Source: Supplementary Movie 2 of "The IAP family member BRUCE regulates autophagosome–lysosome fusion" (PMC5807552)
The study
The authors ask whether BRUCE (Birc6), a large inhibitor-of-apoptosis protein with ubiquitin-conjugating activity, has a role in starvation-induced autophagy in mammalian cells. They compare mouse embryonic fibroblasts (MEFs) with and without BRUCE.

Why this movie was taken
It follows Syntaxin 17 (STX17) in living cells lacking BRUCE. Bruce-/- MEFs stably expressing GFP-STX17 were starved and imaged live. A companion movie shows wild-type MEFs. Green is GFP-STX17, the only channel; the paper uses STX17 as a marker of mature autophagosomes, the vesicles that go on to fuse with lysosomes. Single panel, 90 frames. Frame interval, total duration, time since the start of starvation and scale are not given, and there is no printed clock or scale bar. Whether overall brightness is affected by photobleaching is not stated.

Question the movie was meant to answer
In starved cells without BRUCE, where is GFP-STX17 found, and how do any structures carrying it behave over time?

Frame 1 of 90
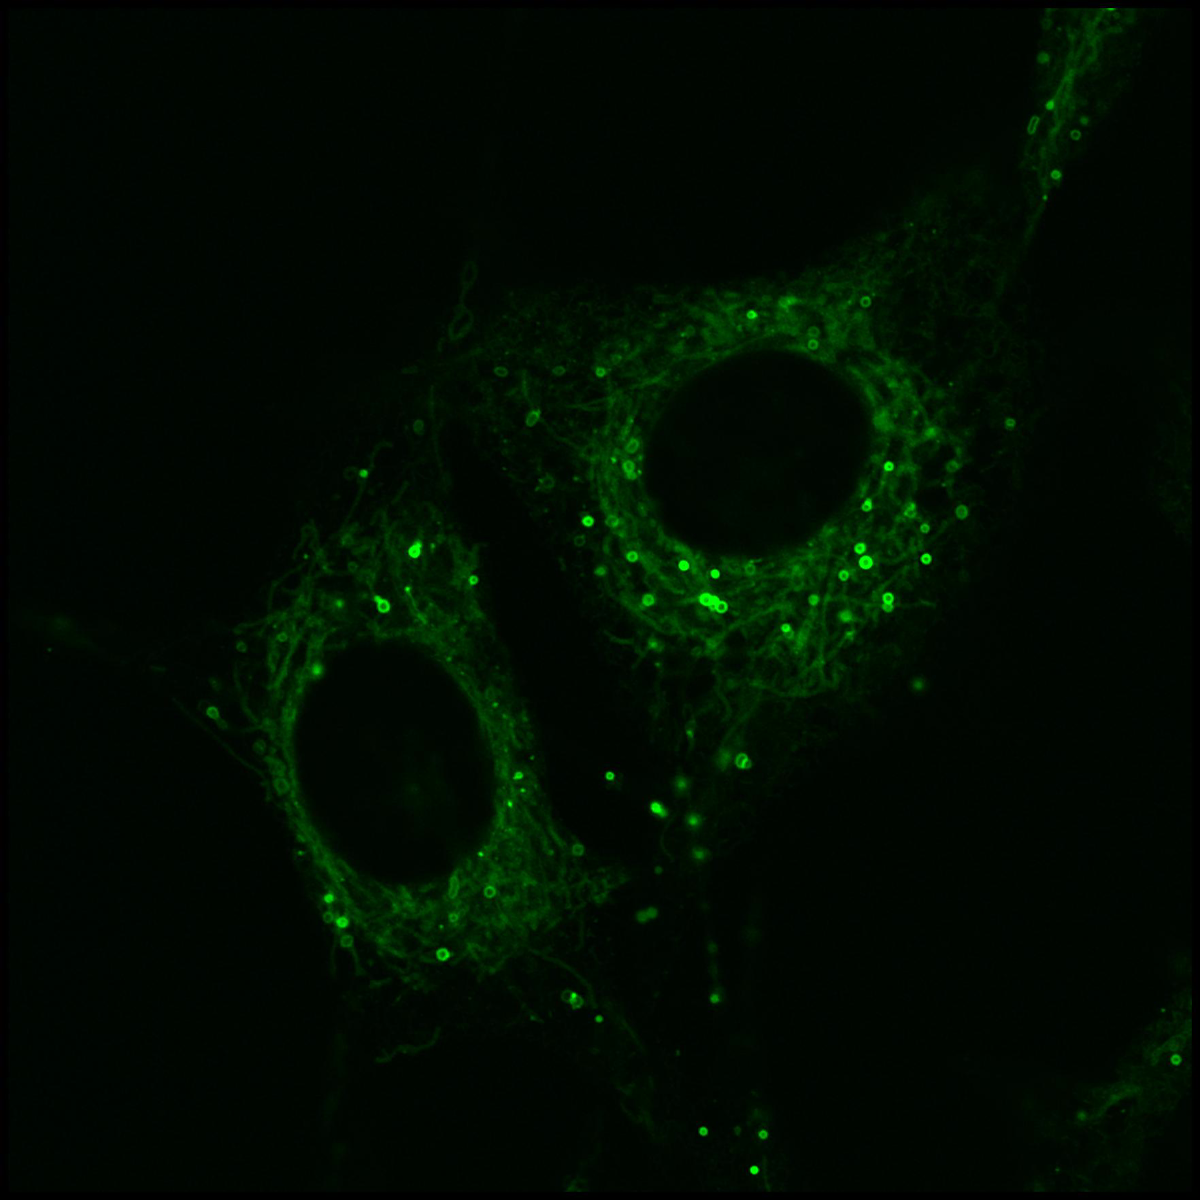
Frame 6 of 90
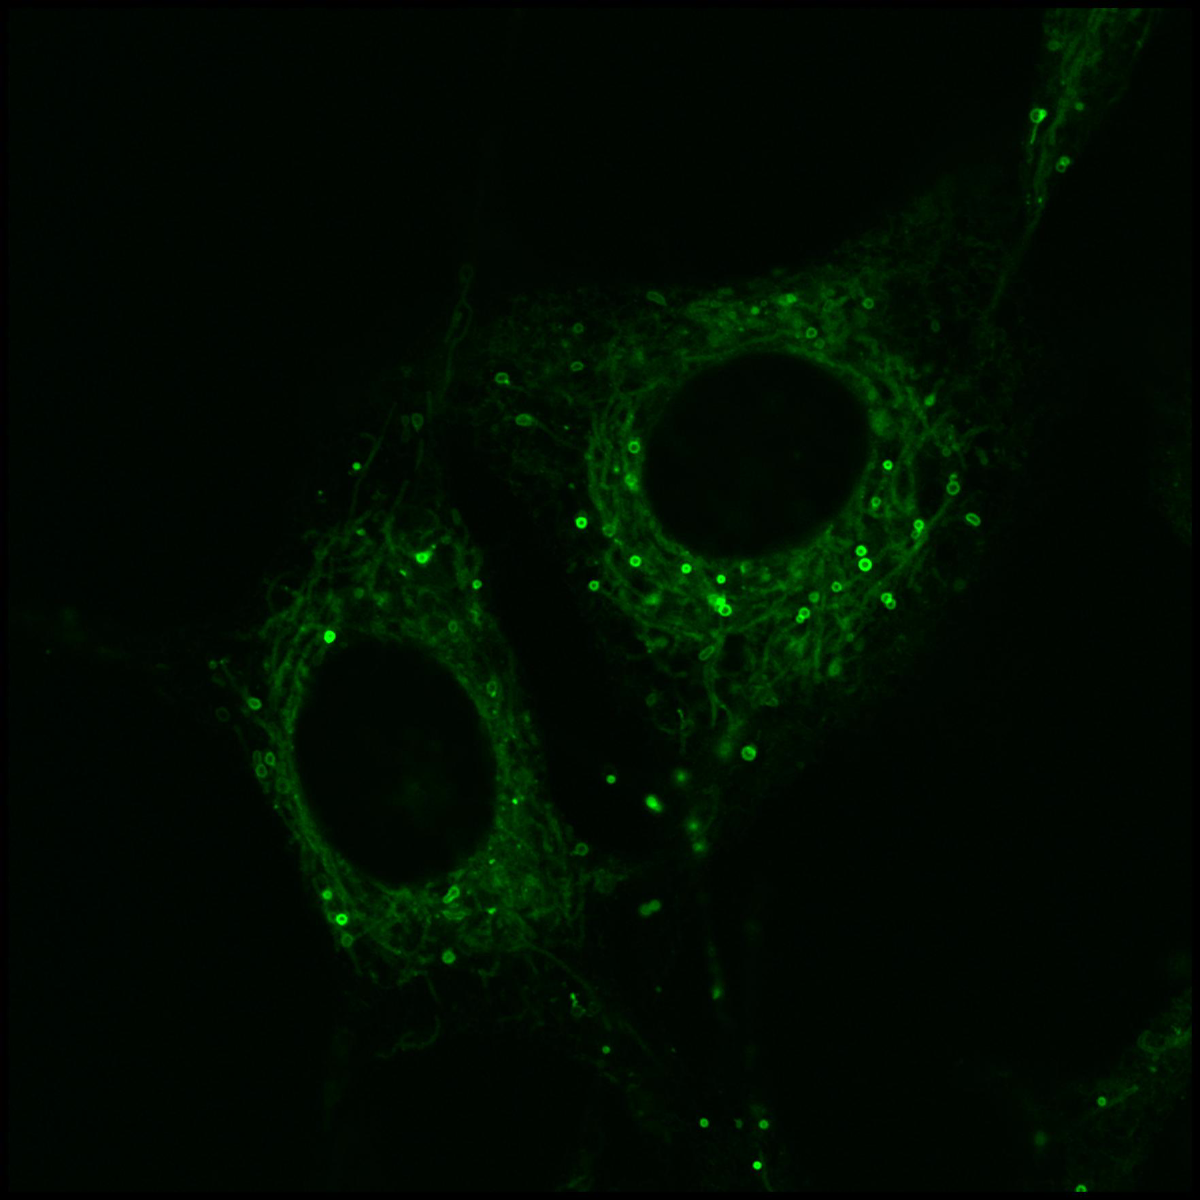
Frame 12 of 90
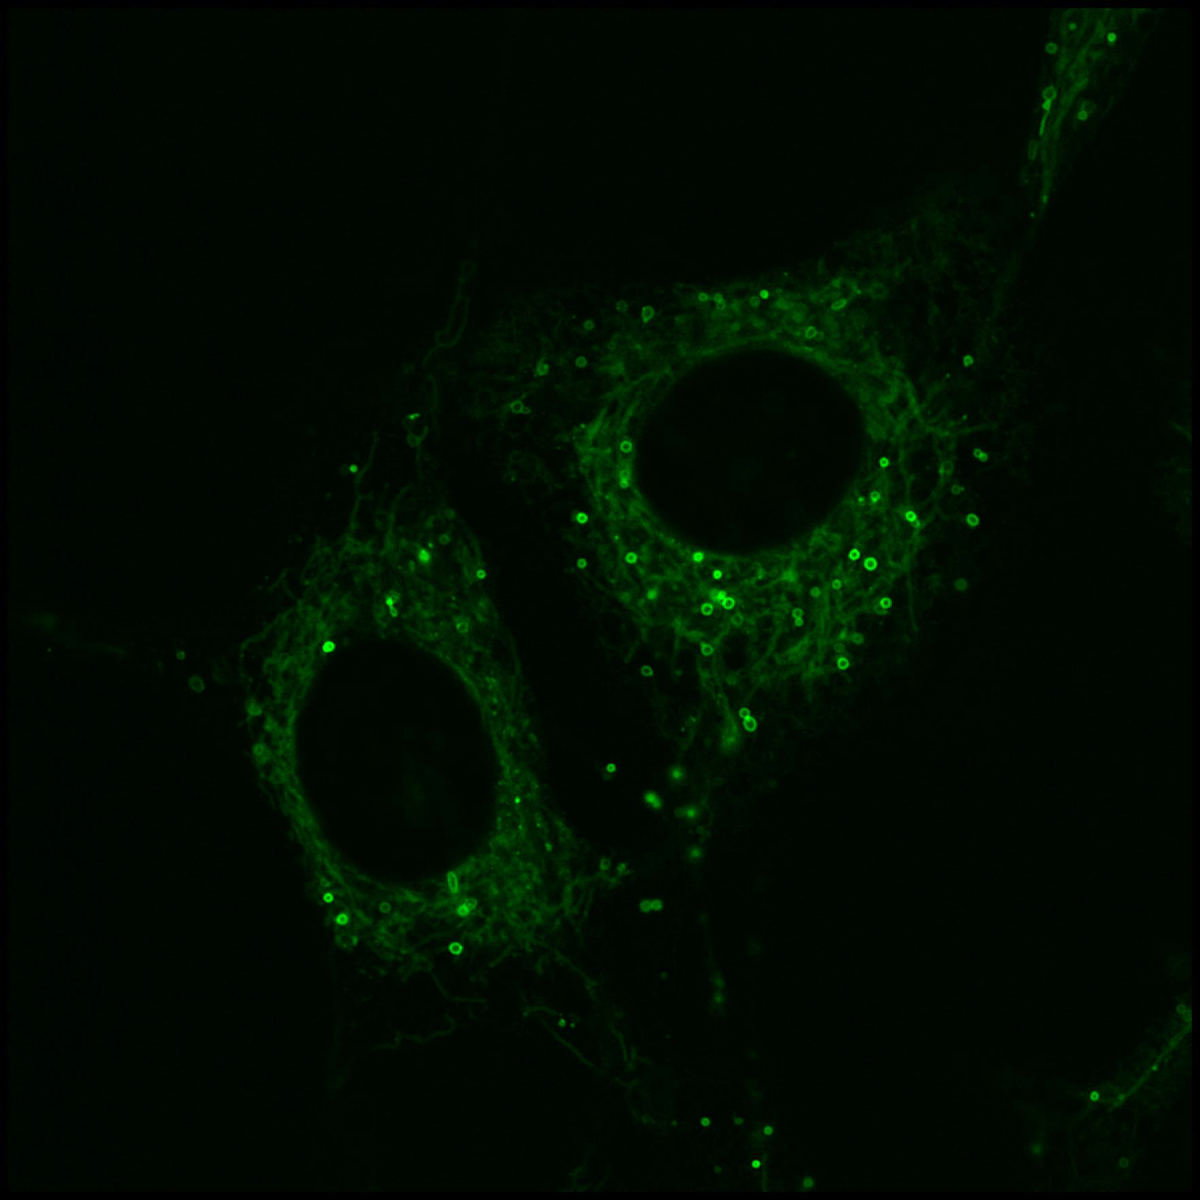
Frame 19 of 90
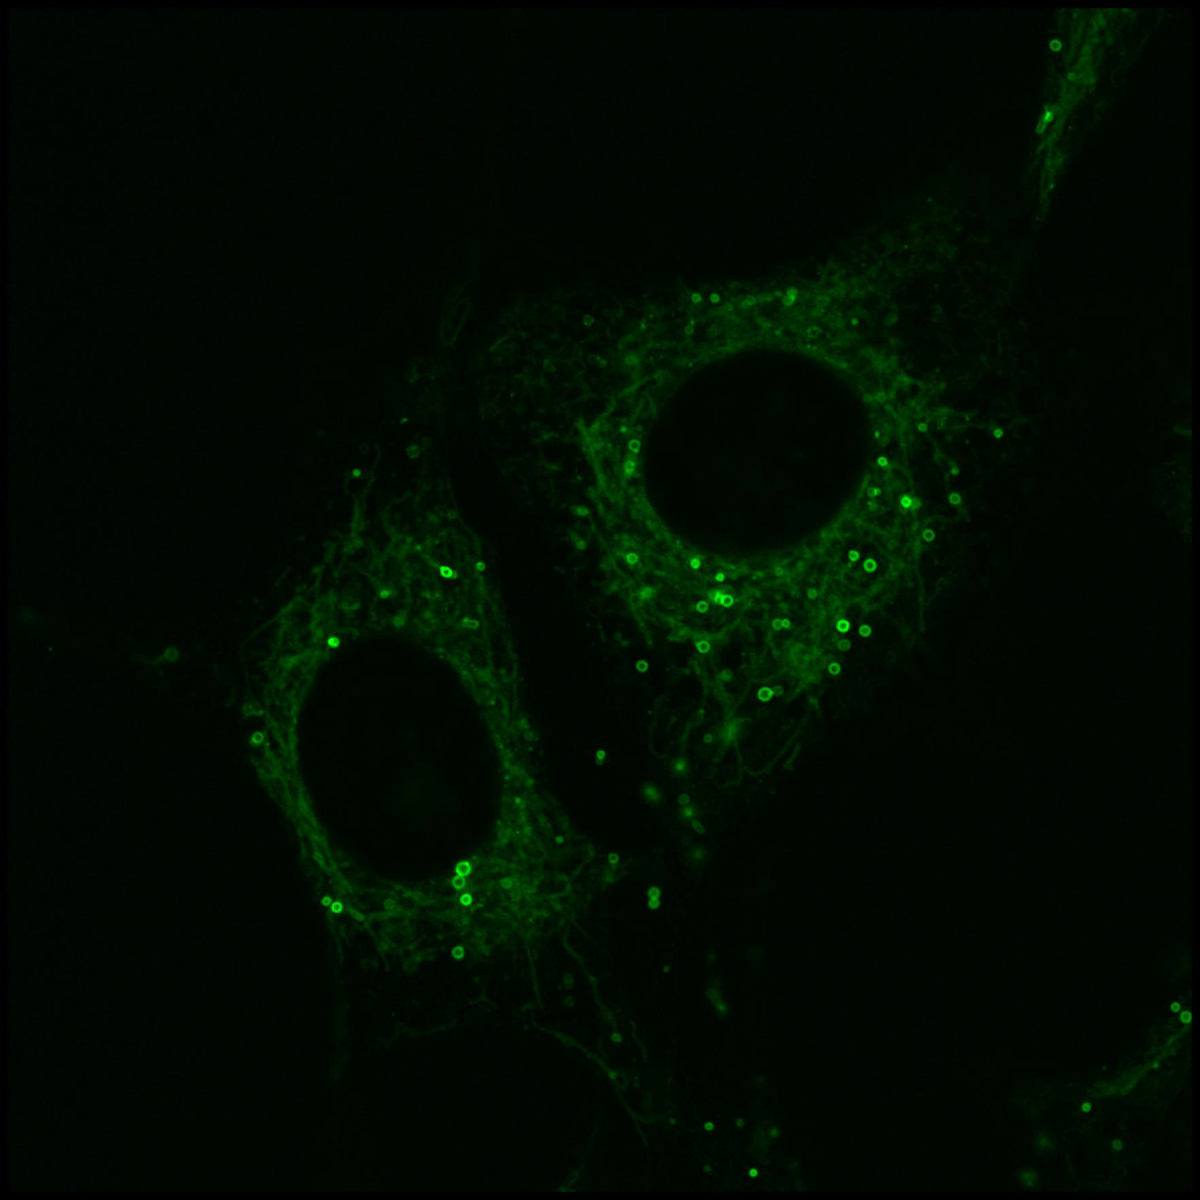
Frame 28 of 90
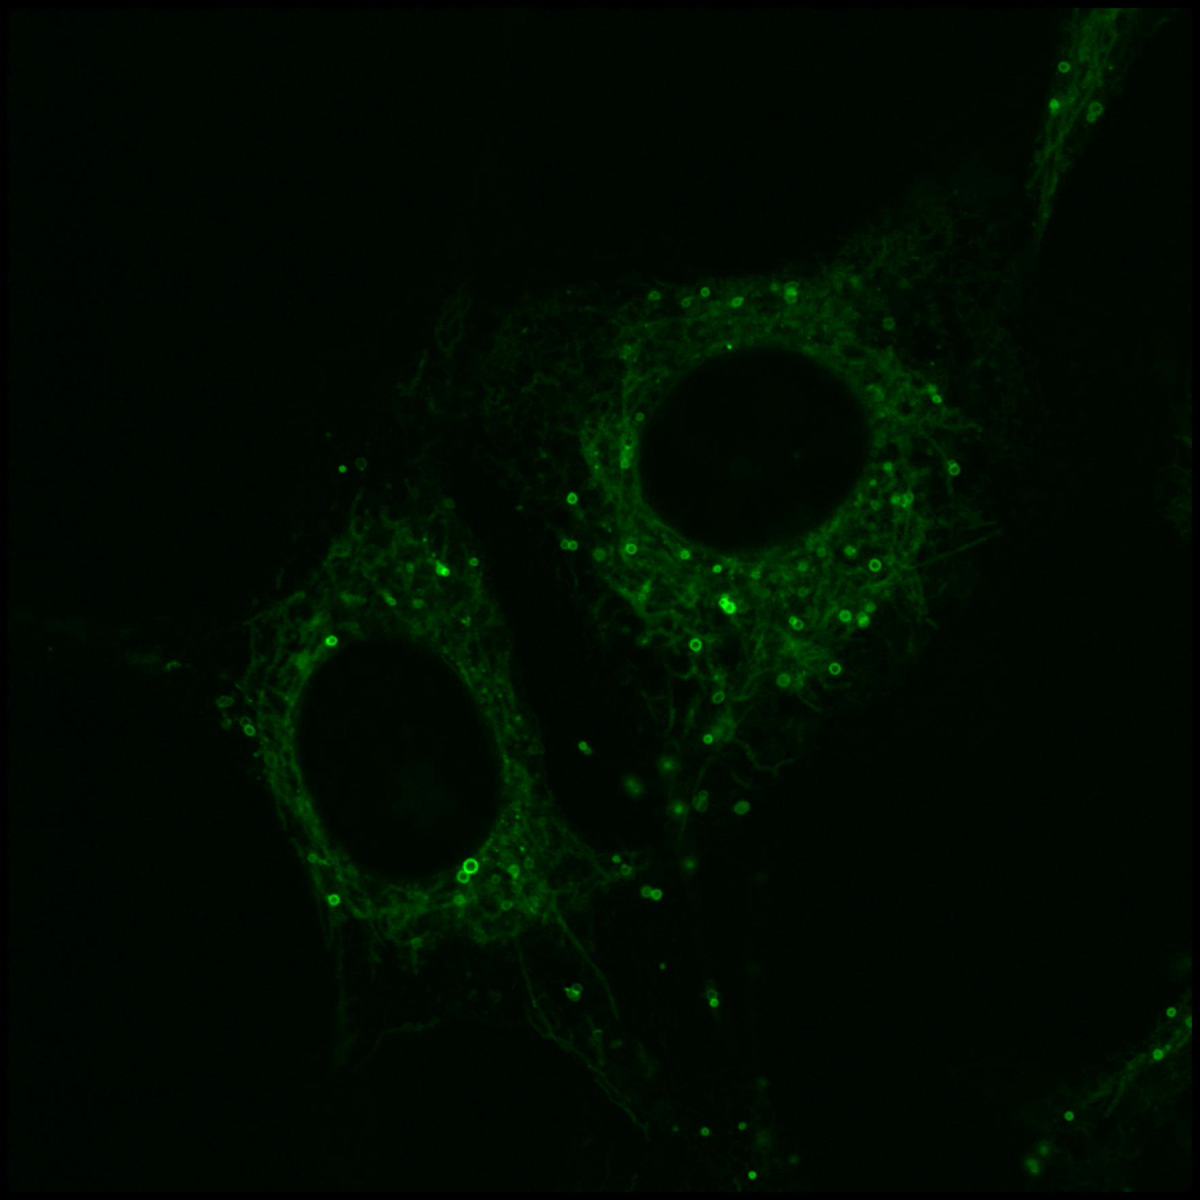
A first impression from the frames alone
Bright STX17 rings become fewer in cells lacking BRUCE, where a simple fusion block predicts accumulation. The earlier count, made relative to the dimming network, falls from about 45 to about 20 bright rings, and the sheets show the same thinning. If lysosomal fusion were blocked while starvation kept producing autophagosomes, STX17-positive vesicles should hold steady or build up. The fall could mean continuing release, falling production late in starvation, STX17 leaving without fusion, or more bleaching on vesicles than on a network that exchanges its protein. The last would mimic release across the field and has not been excluded.

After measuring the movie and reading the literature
Bright STX17 rings thin out, cause unresolved
In one movie labelled as starved cells without BRUCE, bright STX17-coated vesicles fall by about 40 per cent in total and in three of four cells, partly because vesicles dim against the rest of the cell and partly because fewer new ones appear, so the fall cannot show whether fusion with lysosomes is blocked.

STX17 marks completed autophagosomes, which then fuse with lysosomes. If fusion stopped while starvation kept making them, rings should accumulate. In Movie 2, labelled as cells without BRUCE, bright rings instead become fewer: 74 to 44 above twice the network and 44 to 24 above three times. This holds in 3 of 4 cells, mostly in the upper one (40 to 24); the left falls 18 to 14 with a rebound, and the lower-right cell rises, 1.4 to 3.5. Uniform dimming does not explain it: frame 1 dimmed to the level of frame 90 gives the same count, injected rings are found equally well at both ends, and the network stays sharp.

The decisive tests cannot be run on a single plane and colour: photobleaching recovery, volume imaging, a lysosome marker or bafilomycin. What can be measured gives a mixed answer. The fall shrinks to 17-25% at lower thresholds, a sign of dimmer as well as fewer vesicles. In frames 1-30, 31 of 44 tracked vesicles dim faster than the network; later about half do, with wide confidence limits. Dimming predicts about half of the fall, but anything from a fifth to all is allowed. New tracks drop from 92 to 63 to 49 per third, or 66, 39, 33 after removing probable re-links, while ends also fall, 92, 76, 55. So the later fall goes with fewer appearances, not with faster clearance. Whether that means less production or less supply into the focal plane is untested. Some rings persist for most of the movie and some vesicles visibly blur.

The only other movie, labelled wild type, rises from 29 to 46, the reverse of a naive block. But it starts ring-poor, Movie 2 starts ring-rich, its interval is probably longer, and the main text cites it for knockout accumulation, so even the labels carry some doubt.

The paper does not report this time course: Fig. 6 shows fixed cells without STX17 counts. Its own Fig. 5 shows a reduced but not absent entry of LC3B into lysosomal vesicles, so a strict block is not what its data require, and a partial defect with falling production would give the same movie. Other work found no fusion defect without BRUCE in other settings, and formation in starved mammalian fibroblasts is described as returning to baseline. My conclusion: a measurable fall in one field, of mixed and partly optical origin. It neither refutes nor supports the fusion model, and interest is low to modest.

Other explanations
1. Uniform dimming or detection failure: about 0.03; degraded-frame and injection controls are against it. 2. Stronger bleaching on vesicles explains nearly all: about 0.2; the upper CI reaches this, while no relative dimming is detected after frame 30 (CIs are wide) and 20 of 58 long tracks dim no faster than the network. 3. Vesicles leaving focus as the main cause: about 0.15; at least three of seven gallery vesicles blur, but the network stays sharp. Not excluded, since my focus test failed. 4. Continuing fusion or STX17 release as the main cause: about 0.15; 89 of 222 track ends occur while still bright, but so do 155 of 262 in the other movie, and linking errors or z exit look the same. Ends do not rise with time. 5. Exchanged movie labels (not exclusive of the above): about 0.1; the main text cites Movie 1 for knockout accumulation, the supplement calls it wild type, and Movie 1 is the one that accumulates. A citation slip is likelier. 6. Different stage of starvation explaining the opposite trends: plausible; Movie 2 starts ring-rich, Movie 1 ring-poor; untested.

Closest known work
Nearest: PMC6103727 (opened, passages), same group's summary: STX17 vesicles form in BIRC6-deficient cells and are raised at the basal state; no time course. PMC6863627 (opened, passages): no autophagosome-lysosome fusion defect seen in BIRC6-KO cells; different cells, no STX17 movie. PMC6519829 (opened, passages): BRUCE depletion raises autophagy without blocking fusion in unstarved cells. PMC11794943 (opened; only the abstract passage matched): in normal mammalian fibroblasts autophagosome formation rises in acute starvation and returns to baseline after extended periods; a later fall is thus ordinary, though its time scale may be longer. PMC5087675 (opened, passages): STX17 puncta in LAMP-2-deficient MEFs, fixed cells. PMC11152571 (opened, passages): STX17 recruitment; no usable exchange rate found. Left as new: only the time course of STX17 ring number in one knockout movie; no new mechanism.

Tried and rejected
Against my reading: the lower-right cell rises and the left cell rebounds; vesicle dimming could account for the whole fall at its upper CI; about a third of 'new' tracks are probably re-links. First tracking script returned nothing, rerun. The per-vesicle sharpness split was uninformative. Comparing ring lifetimes between movies was rejected: 64 tracks exceed 30 frames in Movie 2 and 8 in Movie 1, but Movie 1 changes more per frame (network lag-1 correlation about 0.35 vs 0.64; steps 4.5 vs 2.8 px), so its interval is probably longer. Shape-only counting admits network texture. Track ends could not be sorted into fusion, release or focus loss. Movie 1's background drifts from about 1 to 3, so its absolute brightness was not used. Literature searches gave no usable STX17 recovery rate.

